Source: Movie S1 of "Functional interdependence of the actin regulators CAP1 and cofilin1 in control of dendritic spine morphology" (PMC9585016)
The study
The authors ask what the actin-binding protein CAP1 does in dendritic spines, the small protrusions that carry most excitatory synapses. They use cultured hippocampal neurons from embryonic day 18.5 mice with floxed CAP1, transfected with active Cre (CAP1 removed) or an inactive Cre mutant (control).

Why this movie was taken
It is the control example (inactive Cre, CAP1 present) of fluorescence recovery after photobleaching in one mushroom-like spine. The live neuron, 16-17 days in culture, expresses GFP-actin, which reports actin; it is shown in a false-colour intensity scale (apparently dark blue low, yellow-white high). Single panel, confocal, 35 °C. A yellow asterisk lies beside one bright structure, presumably the bleached spine; the paper does not explain it. The printed clock runs from -10 to 300 s. Stated protocol: 5 frames 2 s apart before bleaching, a bleach of a 3 µm spot (5 × 1.5 s), then 20 frames every 2 s, 10 every 5 s and 20 every 10 s, so frame intervals are uneven. No scale bar.

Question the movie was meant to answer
How does the GFP-actin signal in the targeted spine behave over time after the bleach, compared with before it?

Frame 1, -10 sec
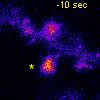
The neuron concentrates actin in its dendritic spines, where filaments give each head its shape and support the excitatory synapse it usually carries. The spine next to the asterisk, presumably the target, is the brightest structure here: a rounded head set off from the dendrite, joined to it by only a faint bridge that is probably its neck. The dendritic shaft is much dimmer, and other actin-rich spots on or beside it are probably neighbouring spines, including one that lies over or close to the shaft. GFP-actin reports total tagged actin, monomer and filament together, so a bright head means much actin in its volume, not how fast it turns over.

In spines generally, most filaments treadmill: they add subunits at barbed ends, many near the membrane, and lose them at older ends, where cofilin helps dismantle them. In other work, CAP proteins speed this disassembly and recharge the released monomers with ATP; CAP1 is present in this control. Bleaching will darken the head's tagged actin without removing it. Signal can then return only as unbleached monomers enter through the neck and replace bleached subunits in filaments, while long-lived filaments should stay dark. This frame, before the bleach, sets the baseline.

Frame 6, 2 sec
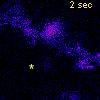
The spine beside the asterisk is now confirmed as the target: the bleach has destroyed nearly all the fluorescence of its tagged actin. Until 2 s before the bleach, the head kept its shape and brightness, which suggests that filament assembly and disassembly were roughly balanced. By 2 s only a trace of GFP-actin remains. The head itself presumably persists, its filaments intact but carrying dark GFP, so this is not actin loss. The trace could be tagged actin that escaped the laser or the first fresh monomers to enter.

The faint bridge to the dendrite has also vanished, so the bleach probably covered the neck. The shaft nearby and the actin-rich spot over it are dimmer too, though still clearly visible. Stray laser light probably contributed, as did mobile actin bleached while diffusing through the spot; a slight focus shift is possible. The dendrite still holds unbleached actin to resupply the head, but that pool is somewhat reduced, which could limit later recovery independently of filament turnover.

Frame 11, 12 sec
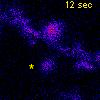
The spine head is restocking with unbleached actin from the dendrite. GFP-actin signal climbs from a trace at 2 s to a faint patch by 4-6 s and a distinct rounded head by 12 s, about as bright as the nearby shaft but far below its pre-bleach level. Its return at the same place, with a similar rounded form, supports the view that the bleach left the spine intact and hid its actin rather than removing it.

In other work, small proteins diffuse through most spine necks within about a second, so a rise still under way at 12 s probably reflects more than monomer entry: new subunits are likely joining barbed ends as bleached ones leave. A narrow neck or the partly bleached supply could also slow refilling. The neck itself remains too dim to see. The head fills diffusely, with no resolvable rim. The neighbouring spine over the shaft only fluctuates, so the sustained rise is specific to the bleached head.

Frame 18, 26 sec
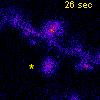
The spine head is now accumulating unbleached actin rather than just filling with it. Its GFP-actin signal rises through about 22 s, and the head becomes brighter than the nearby shaft, which it only matched at 12 s. Freely diffusing monomer should roughly level out between shaft and head, so this excess suggests that the head is retaining subunits, most likely by building them into filaments as bleached ones leave. That strengthens the earlier case for turnover, though brightness also depends on the thickness and focus of each compartment.

From 22 to 26 s the head changes no more than the frame-to-frame flicker, so a slowdown is possible but a plateau cannot be claimed. It remains dimmer than the neighbouring spine over the shaft, although it was the brightest structure before the bleach, so much of its actin is probably still dark. CAP1 and cofilin could be helping to free those subunits, but this control alone cannot show it. The shaft shows no clear sustained loss while supplying the head.

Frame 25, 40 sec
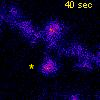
The spine head keeps exchanging dark actin for unbleached actin, but more slowly than in the first 20 s. Its GFP-actin signal edges up between 26 and 40 s, most clearly in the centre of the head from about 36 s, so the possible levelling-off at 22-26 s was not a plateau. The head now approaches the brightness of the neighbouring spine over the shaft, which only fluctuates, while the shaft stays dim and shows no matching rise. The head's excess over the shaft has therefore grown, which favours continued incorporation into filaments over simple monomer entry.

A fast start followed by a slower climb is what successive replacement would produce: free monomer and young filament ends renew first, then subunits deeper in the filaments as they are released. The brighter centre probably reflects the head's greater thickness there rather than a site of assembly. The head is still dimmer than before the bleach, so some actin probably remains dark, although the partly bleached supply also lowers the attainable level.

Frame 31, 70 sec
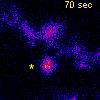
The spine head has now replaced enough of its dark actin to regain its place as the most actin-bright compartment in view. Its GFP-actin signal changes little from 40 to 50 s, strengthens through 55-60 s, then levels off within the flicker, reaching about two-thirds of its pre-bleach signal by 70 s. The head's core draws level with the neighbouring spine over the shaft at about 50-55 s and is clearly brighter by 60-70 s, while that spine fluctuates without a sustained rise. The nearby shaft remains dim but has regained some of the signal it lost at the bleach, so the supply to the head is probably being refreshed from farther along the dendrite.

Monomer entry alone should have finished long before, so the continuing gain most likely comes from filaments shedding bleached subunits and taking up fresh ones. In other work, the dynamic pool of spine actin turns over with a time constant under a minute (PMC4122166), and this head fits that pace. Disassembly and monomer recharging, the steps CAP1 is known to assist, could set the rate here. The head keeps a similar compact form, so replacement explains the rise better than marked growth does. The remaining third leaves room for slower filaments, as well as for the effect of the partly bleached supply.

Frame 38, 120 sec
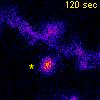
The spine head has replaced most of the actin it can exchange quickly, and its recovery is now close to level. Its GFP-actin signal wavers between 70 and 110 s, with a brighter spell at 75 s and a slightly dimmer one at 100 s. The centre is brightest at 120 s, but the head as a whole is then only at about three-quarters of its pre-bleach signal, so the net gain over these 50 s is small compared with the first minute.

A flat signal does not mean the filaments have stopped: subunits probably still enter and leave, but most of those leaving now fluoresce too, so exchange no longer adds much brightness. Signal has also returned between the head and the shaft, where the faint bridge lay before the bleach, regaining roughly two-thirds of its lost strength by 85-90 s. This is probably the neck carrying unbleached actin again, although the edges of the head and shaft may contribute.

The head now usually outshines the neighbouring spine over the shaft, which fluctuates and looks weaker at 120 s, so the head's retained actin is not explained by a general brightening. Any remaining shortfall could reflect slow filaments, the partly bleached supply or fading from repeated imaging, which this spine alone cannot separate.

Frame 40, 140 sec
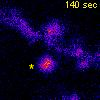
The spine head holds its recovered actin signal level, at about three-quarters of its pre-bleach value, so dark subunits are now being replaced too slowly to add visible brightness. The bright centre seen at 120 s weakens through 130 and 140 s while the signal of the whole head stays the same. That peak was therefore flicker or a passing concentration of filaments, not a renewed phase of recovery. By 140 s the signal spreads more evenly through a slightly broader head. Actin-driven reshaping, common in live spines, could do this, but so could a small focus shift, and one frame cannot show growth.

The neighbouring spine over the shaft regains part of the brightness it lacked at 120 s, so its weakness then was fluctuation rather than lasting actin loss. A small spot on the shaft behaves differently, brightening by about a quarter from 120 to 140 s to exceed its pre-bleach level. Actin is probably gathering there locally, since the rest of the dendrite does not rise as much. The target still outshines both, as expected if the head keeps much of its actin in filaments. Continued exchange of one fluorescent subunit for another would be invisible here.

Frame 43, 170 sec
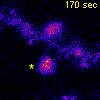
The spine head holds its recovered actin near a steady level, consistent with its quickly exchanged pool being largely renewed. Its GFP-actin signal changes by only a few per cent from 140 to 170 s, with a brighter core around 160 s that breaks into small peaks by 170 s. The neighbouring spine over the shaft also brightens at 150-160 s and then eases slightly. Because that spine lay outside the main bleach, the target's similar small swing need not mean a new phase of replacement.

The head looks narrower and more oblique at 150-160 s, then slightly broader at 170 s, so the breadth at 140 s was not the start of steady growth. Actin assembly and disassembly at the membrane may be flexing the head, as in other live spines, though focus or noise could contribute.

The spot on the shaft keeps gaining GFP-actin and by 170 s is nearly twice as bright as before the bleach. That is more than restocking, so actin is probably accumulating there, perhaps in a small filament patch or an emerging or tilted spine; a focus change could add to it. The head still greatly exceeds the dim shaft around it, as expected if filaments are retaining actin there.

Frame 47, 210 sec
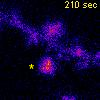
The spine head holds its recovered actin steady through another 40 s, as expected if most subunits that leave its filaments are now replaced by equally fluorescent ones. Its GFP-actin signal stays within a few per cent from 170 to 210 s, with no sustained rise. The head keeps nearly the same width, while the bright peaks inside it rearrange from frame to frame. This fits filaments rearranging within a stable mass of actin better than growth.

The neighbouring spine over the shaft behaves differently: it loses its bright core by 190 s and regains much, but not all, of it by 210 s, with its signal more spread out. Its actin may be loosening or redistributing, or the head may have tilted or drifted out of focus. Because the target does not dim with it, general fading is a poor explanation. The gap between the two spines widens at 190-200 s through the neighbour's decline, and is not evidence of further recovery in the target.

The spot on the shaft reaches about twice its pre-bleach signal near 190 s and then stops rising. The target, the neighbour and this spot therefore change independently, which suggests that each compartment regulates its actin locally.

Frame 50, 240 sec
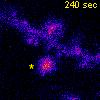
The spine head keeps its recovered actin near the same level, so incoming and departing fluorescent subunits still appear roughly balanced. Its GFP-actin signal stays strong through 230 s, while the bright peaks inside it regroup from one frame to the next. At 240 s the core is somewhat dimmer and smaller within a soft, rounded surround. One such frame falls within the earlier wavering, so it could be filaments rearranging, a slight focus change or noise, and does not establish actin loss.

The neighbouring spine over the shaft regains a more compact core at 220-230 s and keeps an elongated one at 240 s. Its loosening around 190-210 s therefore looks like reversible remodelling or a focus shift, not lasting loss of actin. The target still outshines it and the dim shaft, even though actin has had minutes to diffuse between compartments, which again favours retention in filaments. A level signal cannot reveal how fast those filaments are still turning over.

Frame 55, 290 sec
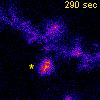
The spine head loses some actin signal and then regains it, its first clear departure from the plateau. Whole-head GFP-actin holds at about three-quarters of its pre-bleach level at 250 s, falls to about two-thirds at 260-270 s, and climbs back by 290 s, when the core forms an elongated peak. The shaft and neighbouring spine show no matching dip, so general fading or a lamp change is unlikely. Filaments may briefly have lost more subunits than they gained, or the head may have tilted or moved in focus.

During the dip the head also lengthens: an extension on the side away from the dendrite strengthens to 270-280 s and remains, weaker, at 290 s. Actin assembly pushing the membrane outward would produce such a protrusion, and part of the head's actin may have moved into it. Because the whole head brightens from 270 to 290 s, packing of existing filaments cannot by itself explain the bright core.

A faint strand links head and shaft at 250-280 s. It lies nearer the neighbouring spine than the bridge seen before the bleach, so it may be a shifted neck or another process. The neighbouring spine stays diffuse and elongated, with only a small peak at 290 s.

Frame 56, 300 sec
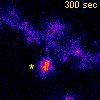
The spine head ends the movie with more GFP-actin signal than at any time since the bleach, close to nine-tenths of its pre-bleach level. Its core peaks merge into a continuous band between 290 and 300 s, but the whole head brightens too, so denser packing alone is not enough. The head may have added actin, or slow filaments may still be swapping dark subunits for fluorescent ones, although a jump of this size within 10 s is fast for slow turnover. In other work, many spines enlarge within minutes of a bleach (PMC4122166), yet this head's bright core is no wider. The neighbouring spine dims to its lowest level in the same frame, so a tilt or focus shift favouring the target is also plausible, and this single final frame cannot show a lasting gain.

The extension away from the dendrite is still present. A faint strand again joins head and shaft, though not where the pre-bleach bridge lay, so it is weak evidence about the neck.

Overall, this CAP1-containing spine regained about two-thirds of its signal in 60-70 s and then wavered near three-quarters, consistent with a large, quickly renewed actin pool. One control spine cannot show CAP1's contribution.

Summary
Dendritic spines keep their shape with actin filaments that gain and lose subunits while exchanging monomers with the dendrite. From -10 to -2 s the target spine held a steady, bright GFP-actin signal. The bleach left only about 4% at 2 s, hiding tagged actin rather than removing it, and dimmed the rest of the dendrite by about a third, most strongly near the spine. Unbleached actin then entered: the head matched the nearby shaft by 12 s, exceeded it by 26 s and clearly outshone the neighbouring spine by 60-70 s. Accumulation above the shaft suggests that filaments were incorporating fresh subunits as dark ones left, although thickness and focus also affect brightness. Signal returned around the neck position by about 90 s, and the shaft itself partly refilled. From about 75 to 250 s the head wavered near a plateau, as expected once departing subunits also fluoresced. It dipped at 260-270 s while extending away from the dendrite, then brightened to 300 s. In other work, CAP proteins aid filament disassembly and monomer recharging; CAP1 is present here, but this control alone cannot show its contribution.

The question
The targeted spine almost loses its GFP-actin signal, then regains it quickly at first and more slowly later: about 22% of the pre-bleach level at 12 s, 37% at 26 s, 46% at 40 s, 68% at 70 s and 75% at 120 s. The rise is roughly exponential with a time constant near 40 s (half-time about 25-30 s), and it levels at about three-quarters from 120 to 250 s; the last frame reaches nearly nine-tenths. These values are approximate because they are read back from the false-colour scale, assuming it is linear. The missing quarter is an upper guide to slow actin rather than a measured stable pool, since the bleached supply, imaging fade, focus and fluctuation also affect it. In the paper's single spine without CAP1 (Movie S2), measured the same way, recovery is slower, about 17% at 26 s, 38% at 70 s and 52% at 120 s, but reaches about 72% by 300 s. That fits a role for CAP1 in the pace of turnover, though one spine of each kind cannot establish it.

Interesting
First, the target's whole signal falls to about two-thirds at 260-270 s and rises by more than a third of that value by 300 s, with a dense core and an extension away from the dendrite. The head may be remodelling and adding actin, but the neighbour dims as the target brightens, so tilt or focus could contribute. Confidence in the cause is low; z-stacks with a volume marker would separate these.

Second, a spot on the shaft roughly doubles its signal between about 85 and 190 s, exceeding its pre-bleach level, then partly eases, while the neighbouring spine ends at little more than half its pre-bleach signal. Actin may redistribute independently between nearby compartments. The opposite changes are measurable, with moderate confidence, but direct transfer is a guess; photoactivating actin in one compartment would test it.

Third, the strand at 250-300 s lies nearer the neighbouring spine than the bridge at -10 s, whose position had already regained signal by about 90 s. The neck may have moved, or one strand may not be the neck. Confidence is low; a membrane marker with super-resolution imaging would resolve it.

